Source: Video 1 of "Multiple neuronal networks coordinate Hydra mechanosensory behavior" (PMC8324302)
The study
The authors hold whole or surgically cut Hydra vulgaris in microfluidic chambers, press on the body with a small air-driven valve, and image calcium in neurons or epitheliomuscular (muscle-like epithelial) cells.

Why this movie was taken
It introduces the stimulation system. It opens with a title card; the caption says responses from neurons and from epitheliomuscular cells are shown, so expect successive segments. The dashed blue circle marks the valve (400 µm diameter in the methods), which pushes down on the animal when inflated. The paper's lines carry GCaMP6s in neurons or GCaMP7b in epitheliomuscular cells; both are brighter when calcium rises. The last segment is labelled "GCaMP7b, Ecto. Epithel." (ectodermal), although the paper mostly describes its GCaMP7b line as endodermal. The standard protocol is valve on for 1 s every 31 s, imaged at about 16 frames per second; pressure, playback speed and scale are not stated for this movie.

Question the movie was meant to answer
Does calcium in neurons or epitheliomuscular cells change when the valve presses on the animal, and if so where and when?

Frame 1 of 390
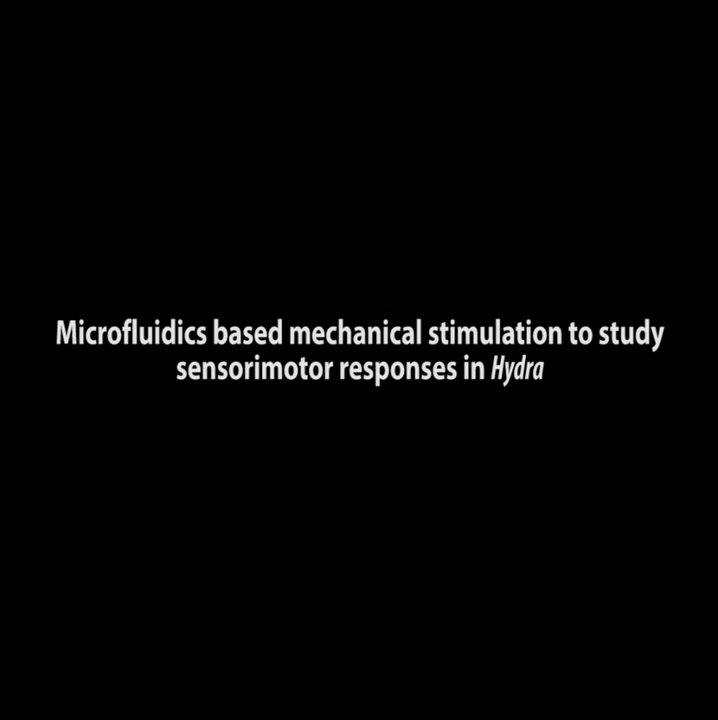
Hydra is a tube of two epithelial layers, ectoderm and endoderm, separated by an elastic extracellular matrix, the mesoglea. The epithelial cells are also its muscle: in other work, ectodermal cells carry contractile processes that run along the body and shorten it, while endodermal processes run around it and narrow it. A diffuse nerve net threads through both layers, denser near the mouth and in the foot, with no brain. Known circuits include contraction-burst neurons, which fire together when the animal shortens, and rhythmic-potential neurons linked to elongation and other slow behaviours. Epitheliomuscular cells are joined by gap junctions, so excitation can also spread from muscle cell to muscle cell.

A press on the body wall should deform cells locally, and probably opens mechanically gated channels in sensory neurons, epithelial cells or both. The experiment asks whether calcium then rises only under the valve, or also in distant neurons and muscle, and whether it follows each press. GCaMP reports calcium, so it follows electrical activity indirectly and with some lag.

This frame is only the title card, naming mechanical stimulation and sensorimotor responses; no animal is visible, so resting activity and posture cannot yet be judged.

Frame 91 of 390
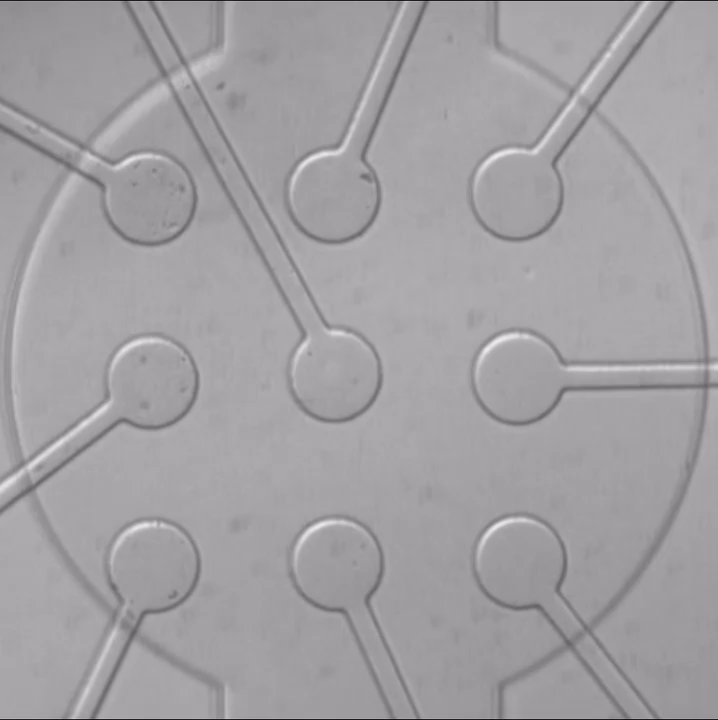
No Hydra is in the chamber yet, so there is still no behaviour or calcium to read; what this transmitted-light view shows is how touch will be delivered. Nine round valves, each with its own air line, sit over one wide chamber, so a single patch of body wall can be pressed while the rest of the animal goes untouched. If these valves are the 400 µm ones, their centres are about 800 µm apart and the chamber is about 3 mm across, room enough for a small animal to lengthen, shorten and bend.

Hydra's epithelial cells are typically tens of micrometres wide, so one press probably deforms a hundred or more of them, with the nerve cells among them. It is therefore a regional touch rather than a single-cell one. Calcium rising well beyond the valve would suggest conduction through the nerve net or coupled epithelium, although tissue stretch and displaced water could also carry force outward.

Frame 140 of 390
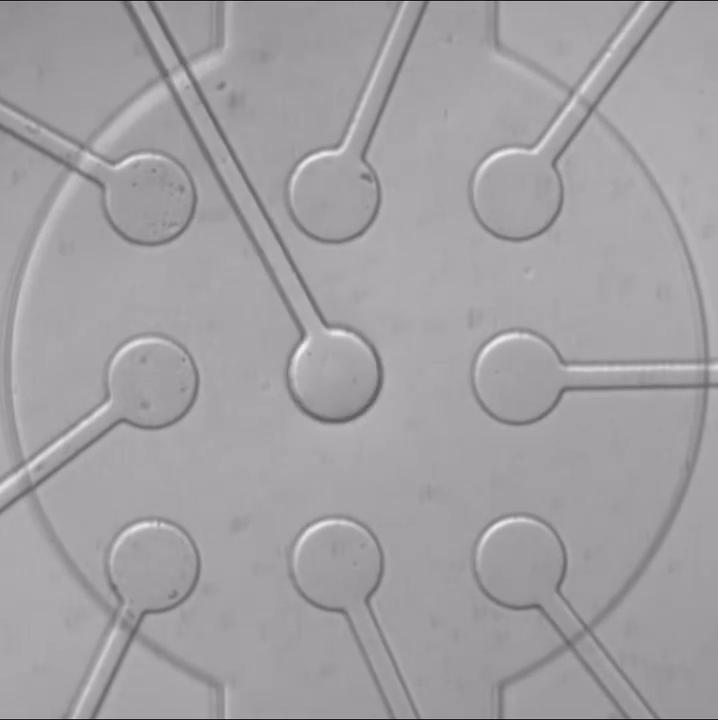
The centre valve is now pressurised, giving the touch a Hydra would feel, though no animal is present to respond. Its membrane becomes shaded like a dome and its outline and air line darken, while the eight neighbouring valves look unchanged, so direct pressure is confined to one patch. The valve is still flat at frame 132 and inflated by frame 140, making the onset abrupt on the movie's timescale.

In an animal, such a press would probably squeeze ectoderm, mesoglea and endoderm together beneath the valve and stretch cells around its rim. A rapid step like this should suit mechanically gated channels, which in many animals respond best to fast deformation. It also gives a clear start time against which to judge calcium.

The brightening here is refraction by the bent membrane. In the GCaMP segments, pressed tissue may likewise shift in focus or thickness, so signal changes directly under the valve will need more caution than changes far from it.

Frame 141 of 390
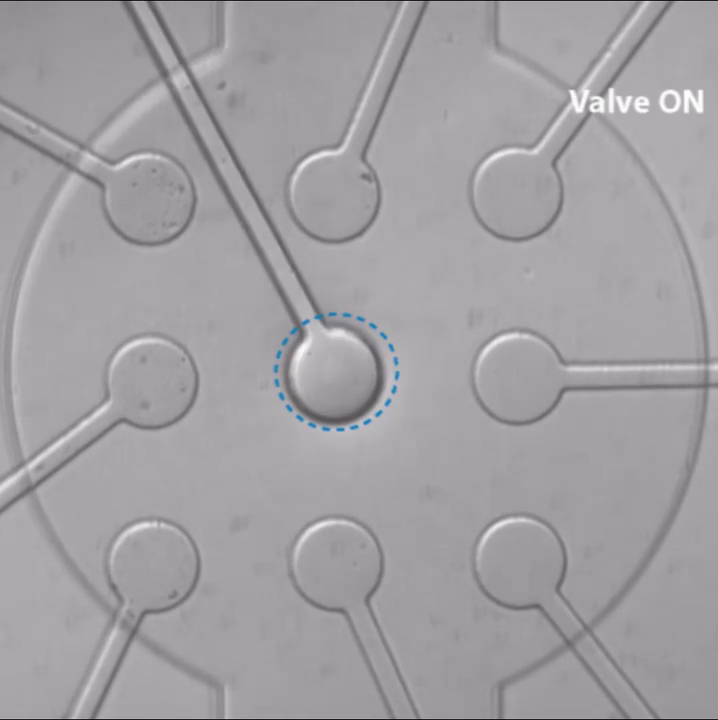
The touch is still building, with no Hydra present to feel it: the pressurised membrane bends further between these two frames, its dark rim thickening and a faint bright halo appearing just outside it. Frame 140 therefore caught a partly inflated valve, not the full press I implied. The eight neighbours stay flat, so an animal's body wall would still be loaded mainly at one patch. The halo may be only refraction, or the surrounding elastomer may flex slightly, in which case cells just beyond the rim would be strained too.

The "Valve ON" label and dashed circle appear after inflation has begun. If later segments are labelled the same way, mechanically gated channels could open slightly before the label, and an early calcium rise need not be spontaneous. The circle is also about a third wider than the valve, so cells just inside it may be stretched or untouched rather than directly squeezed.

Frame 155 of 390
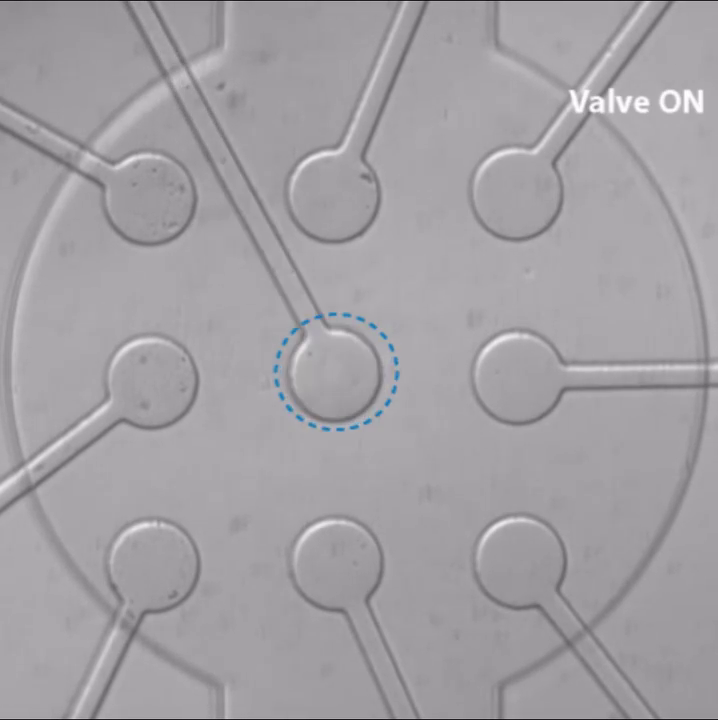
The touch has now been held and let go, still with no Hydra to feel it. The membrane keeps the same dome from frame 141 to 153, then is almost flat by frame 155, with a slightly heavier rim than its neighbours. An animal would therefore get a square step: fast squeeze, steady hold, fast release. If this clip plays at about 16 frames per second, the hold is close to the standard 1 s.

Each phase could drive cells differently. Rapidly adapting mechanical channels would probably open mainly at onset, slower ones through the hold, and release could excite cells again as the elastic mesoglea springs back. Because GCaMP decays slowly, a signal outlasting the press need not mean continued firing.

"Valve ON" remains although the valve has largely deflated, so the label lags at both ends. Calcium rising late in a labelled period could therefore follow release rather than pressure.

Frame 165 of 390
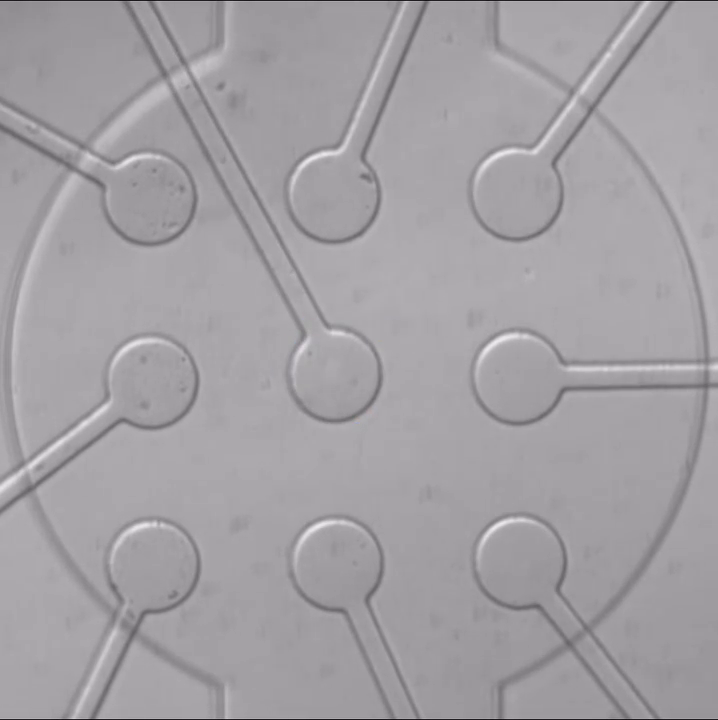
The touch is over, and there is still no Hydra to feel it. The centre valve loses its last heavy rim by frame 157, then looks as flat as its neighbours through frame 165. An animal here would be free of valve pressure between presses, so calcium persisting that long could not be put down to a membrane still pushing on it. It could instead reflect continued firing, slow calcium clearance, GCaMP's own decay, or tissue slow to regain its shape.

In the standard protocol about 30 s pass before the next press, probably enough for many mechanical channels to recover and for the mesoglea to spring back. Whether cells respond afresh to each press can only be judged once an animal is shown.

The label and circle are also gone by frame 157, so my warning about late calcium rises applies only to the last frame or two of a labelled press.

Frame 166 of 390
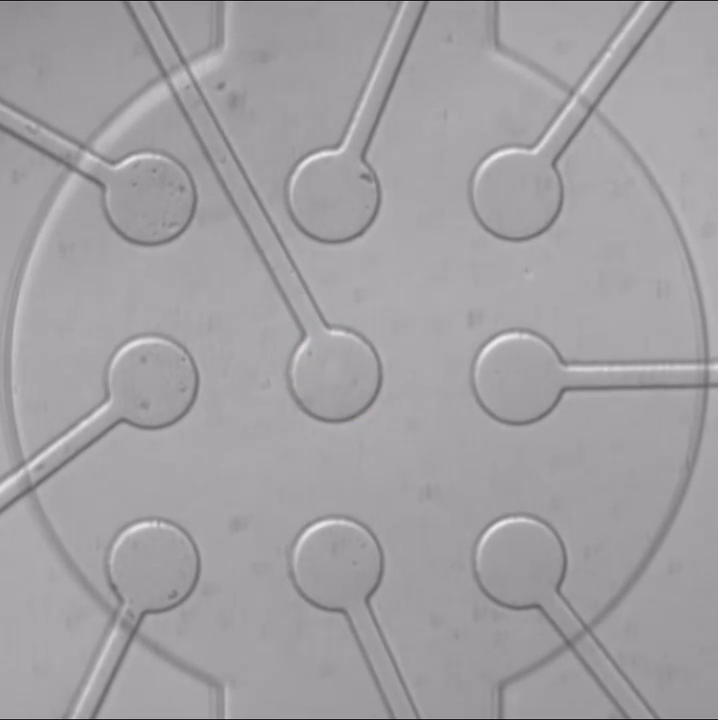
The system is at rest: no Hydra is in the chamber, and the centre valve stays as flat as its eight neighbours from frame 165 to 166. One frame apart, this shows only that the membrane is not creeping or rebounding after its release, so an animal lying here would still be free of valve pressure.

That gives the coming calcium segments a usable baseline. Hydra's nerve net and muscle are known from other work to fire spontaneously, so activity between presses is to be expected. A calcium rise while the valve is flat, and well after release, would more likely be this intrinsic activity or a delayed response than direct squeezing. Telling a touch response from a coincidental burst will need calcium to rise soon after onset, preferably on repeated presses.

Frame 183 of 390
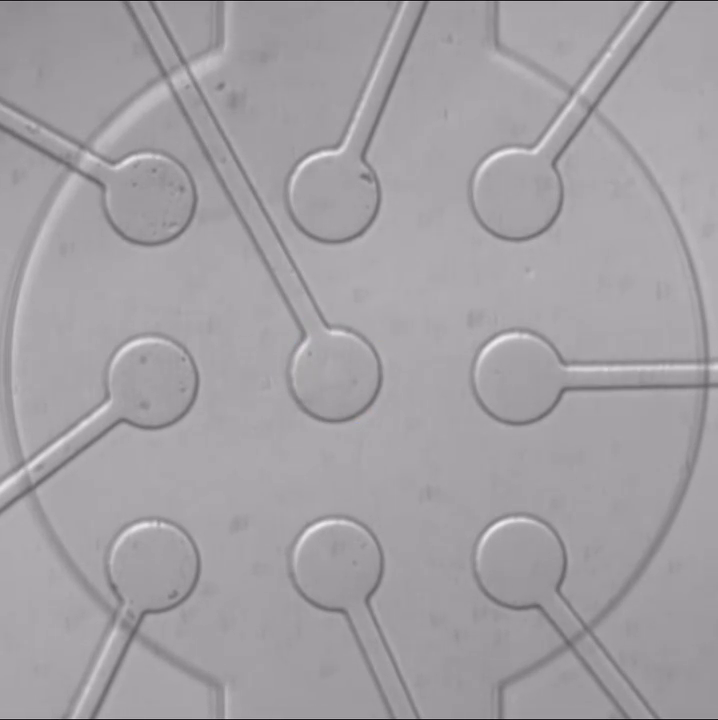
The system stays at rest: no Hydra is present, and the centre valve remains as flat as its neighbours from frame 166 to 183, with no second press or slow creep. It has now been flat since frame 157, longer than the press itself lasted, so an animal here would have had more time without valve pressure than under it.

That still may not be long enough for the calcium signal to settle. In other animals' neurons, GCaMP6s takes about a second or more to fade after firing, and muscle calcium can also be slow to clear. If this clip plays at about 16 frames per second, only some 1.6 s have passed since release, so a touched Hydra could still look bright without any new excitation.

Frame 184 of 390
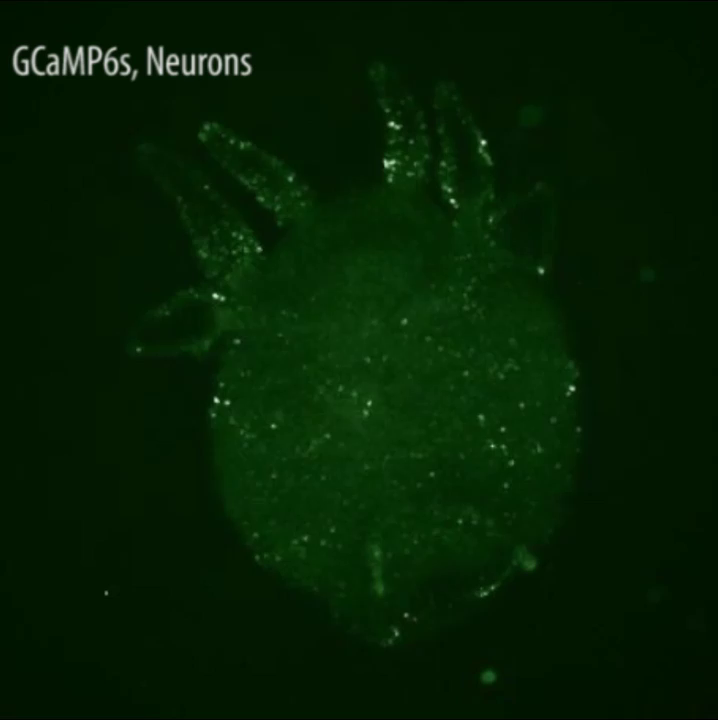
The Hydra's nerve net now comes into view, apparently untouched: this new segment shows GCaMP6s in neurons, with no valve circle or "Valve ON" label. Neurons appear as scattered points through the body column, with many bright ones in the tentacles and a small group at the tapered end opposite them, presumably the foot. This fits the diffuse net described earlier, with no single centre.

One frame cannot separate firing from resting brightness. A bright point could be a neuron with high calcium, one carrying more GCaMP6s, or one in better focus. The haze across the body is probably out-of-focus neurons and tissue autofluorescence.

The body is short and broad. It may be partly contracted, but flattening by the chamber could also widen it. The foot neurons are not uniformly bright, so there is no clear sign of a contraction burst, though its rhythm could be missed here. This is a provisional baseline for the first press.

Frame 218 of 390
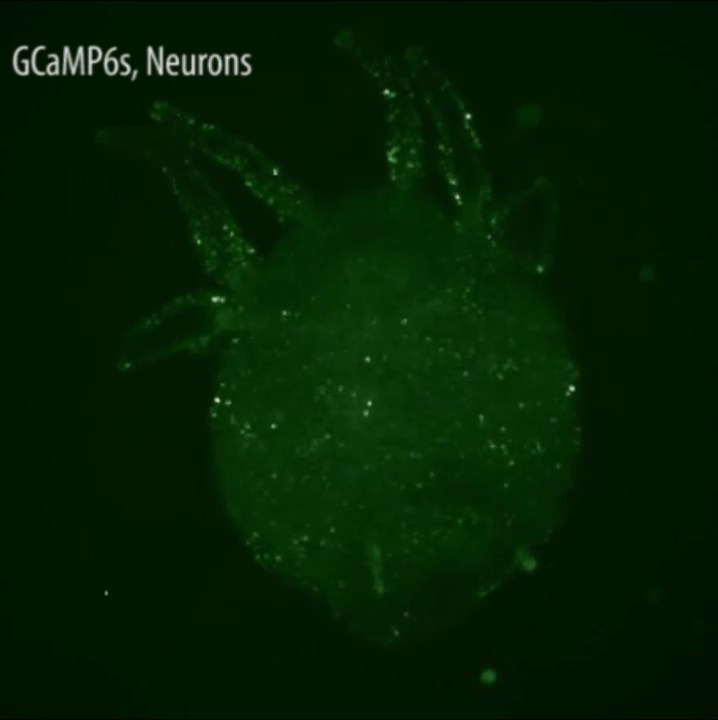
The Hydra is relaxing its tentacles with no valve label or circle shown, so this looks like spontaneous behaviour. Several tentacles lengthen steadily by roughly a third and slim slightly, while the body column keeps its outline. Probably the tentacles' lengthwise ectodermal processes are letting go, with mesoglea recoil, fluid pressure or circular endodermal muscle helping extension.

Neuronal calcium falls in many places. The foot neurons and the short row near them fade steadily until about frame 214, losing roughly half their brightness although the foot hardly moves, so falling calcium is likelier there than lost focus. Body-column neurons dim more weakly: about a third of them lose over 30%, while the surrounding haze is nearly constant, which argues against bleaching of the whole animal. Against this trend, a few isolated points in the upper column brighten around frames 198 to 201. One stays bright to the end of the interval; others fade within about 15 frames, so these look like single neurons firing on their own. There is no net-wide flash.

I earlier saw no clear sign of a contraction burst; the shared fading, with tentacle extension, hints that the segment opened just after one, though the unchanged column leaves that uncertain. Tentacle brightness is harder to read because stretching moves those neurons through focus. The pre-press baseline is therefore drifting.

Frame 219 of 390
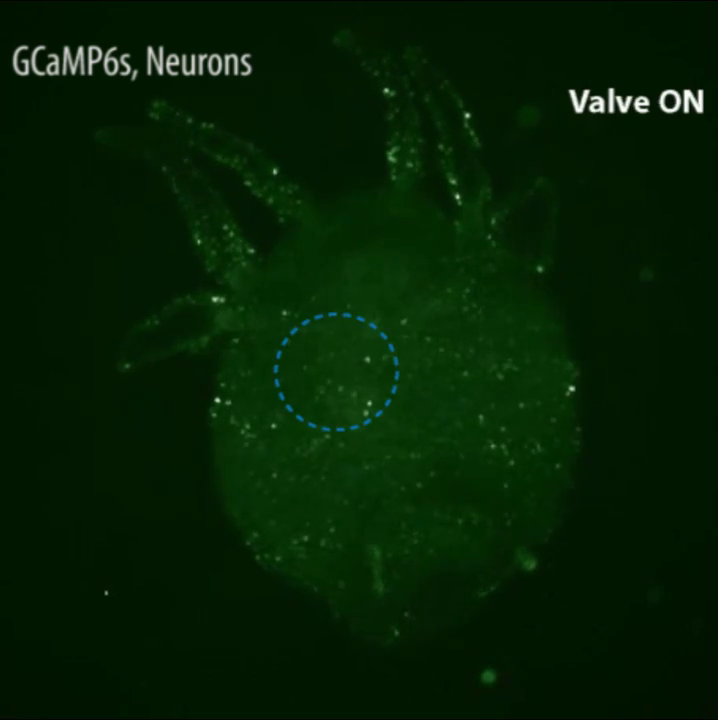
The Hydra is now marked as being touched, but its nerve net shows no clear response yet. The valve lies over the upper to middle body column, off the midline and about a third of the body's width, so the press should reach only a small part of the net and leave the tentacles and foot unpressed.

The brightest neurons inside the circle, near its edge, were already bright one frame earlier, so touch did not light them. They have barely moved, giving no sign yet of strong squeezing. Slight dimming of some body points is too small to call a response. The foot neurons remain dim, and the tentacles hold their length.

This does not show that the animal is insensitive. Even if mechanical channels have opened, GCaMP6s probably needs more than one frame to brighten visibly. Because the foot neurons are dim, a synchronous rise there soon would stand out, and would suggest that excitation had travelled beyond the pressed patch.

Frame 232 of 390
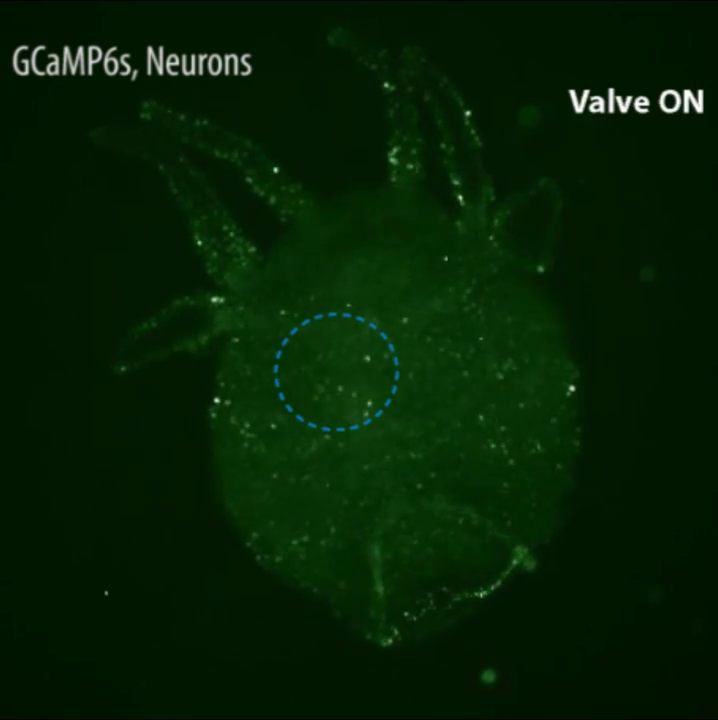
The press now reaches the Hydra's tissue, and the foot neurons fire together two frames later, although the valve is well away from them. At frame 220 the patch under the valve darkens, its neurons lose roughly 30% of their brightness and both flanks bulge, widening the column by about 2%. All this reverses abruptly at 227, so the body was probably squeezed only from 220 to 226, while the label stays on. The dimming is best read as tissue pushed out of focus, not falling calcium.

The foot cluster, the row running from it and bands bordering the lower body stay dim through 221, then light up in a single frame at 222, with no resolvable order. They climb to about 225 and have partly faded by 232. The foot moves by almost nothing, and the squeeze alone at 220 did not brighten it, so tissue shift cannot explain the flash. In other work, gap-junction-coupled neurons of the peduncle, just above the foot, are proposed to pace contractions (PMC3882753), and the peduncle circuit fires first, alone, as a contraction burst begins (PMC8144215). Excitation probably reaches them through the nerve net, perhaps with coupled epithelium.

Neurons under the valve show no flash, and on release they simply regain their earlier brightness, though a response hidden by defocus is possible. Haze across the column rises a few per cent, from unfocused neurons or scattered light. Neither column nor foot visibly shortens. One press cannot exclude a spontaneous burst.

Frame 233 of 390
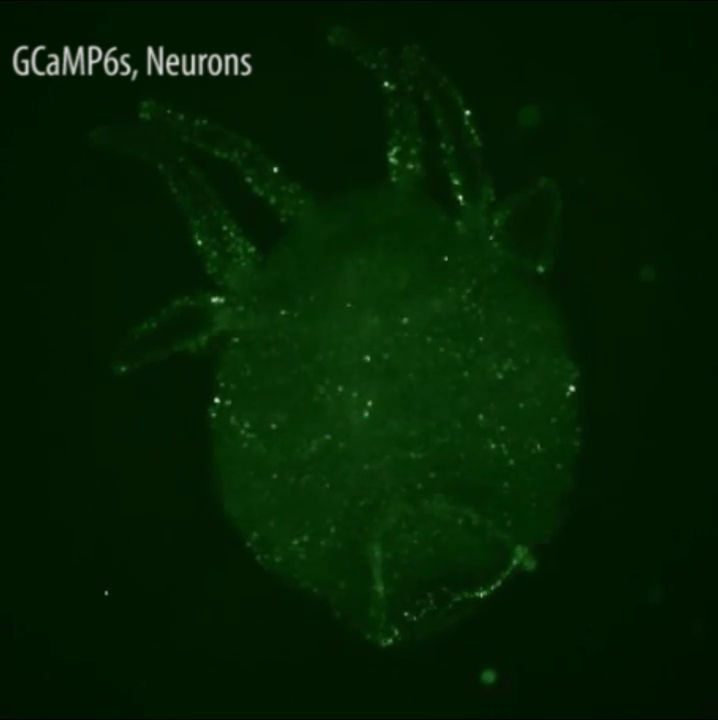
The "Valve ON" label now disappears, and the Hydra's nerve net shows no new response in this single frame. The foot neurons and the row running from them keep their partly faded glow, while the neurons in the patch that was pressed hold their brightness and position. The tissue had already sprung back at frame 227, so this frame marks the end of the label, not of the touch.

The order of events is still informative. The foot flash began at 222, while the tissue was still held down, so release cannot have started it; if touch did, the press itself was the stimulus. The flash stayed near its peak until about the moment of release and has declined since. That leaves two readings open: one brief discharge at onset, with slow GCaMP6s decay, or firing that lasted through the hold and stopped with it. Adaptation of the touch sensors cannot be judged from this trace.

Six frames have passed since the tissue sprang back without a second rise in the foot neurons, which already argues against a prompt release response. The body column keeps its outline, so this flash has not produced a visible contraction.

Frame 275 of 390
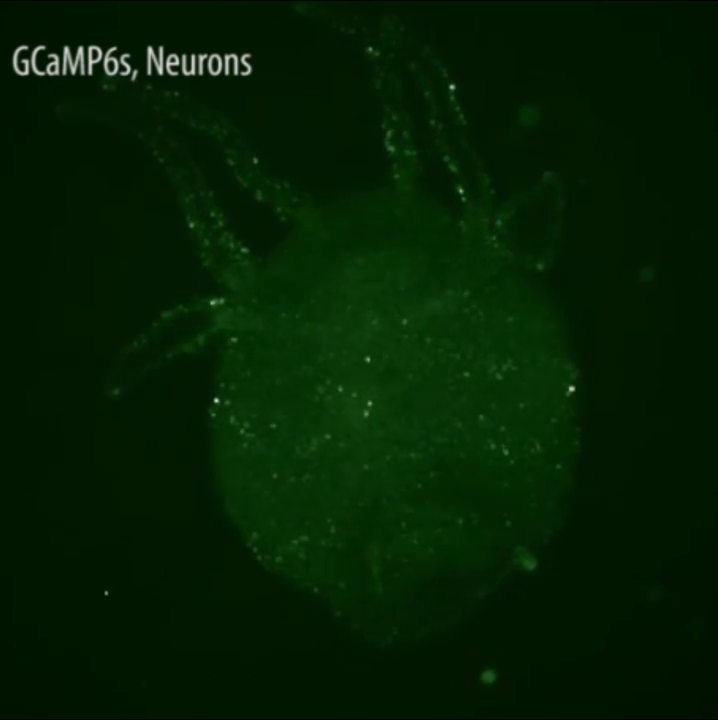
The Hydra's touch-associated pulse dies away without a second one: the foot cluster, the row running from it and the fainter bands of the lower body dim steadily, reach their dim pre-press level by about frame 250 and then fall a little below it. A smooth, shared decline with no re-brightening fits one synchronous discharge, or a short train merged by the indicator, followed by calcium clearance and GCaMP6s decay. It argues against a sustained burst or a release response in these cells. Settling below the pre-press level suggests that the slow fade seen before the touch had not finished when the press arrived.

The neurons in the pressed patch mostly stay as they were, so their brightness still says little about who sensed the touch. Elsewhere in the column many neurons dim slightly, and a few isolated ones in the upper column fade on their own schedule, suggesting they do not belong to the foot-centred group.

The column keeps its length and width to within about 1%, while several tentacles lengthen and slim again. Their longitudinal muscle is probably still relaxing, so this pulse was too weak, or too brief, to drive visible shortening. A repeat press in this animal is still needed to rule out coincidence.

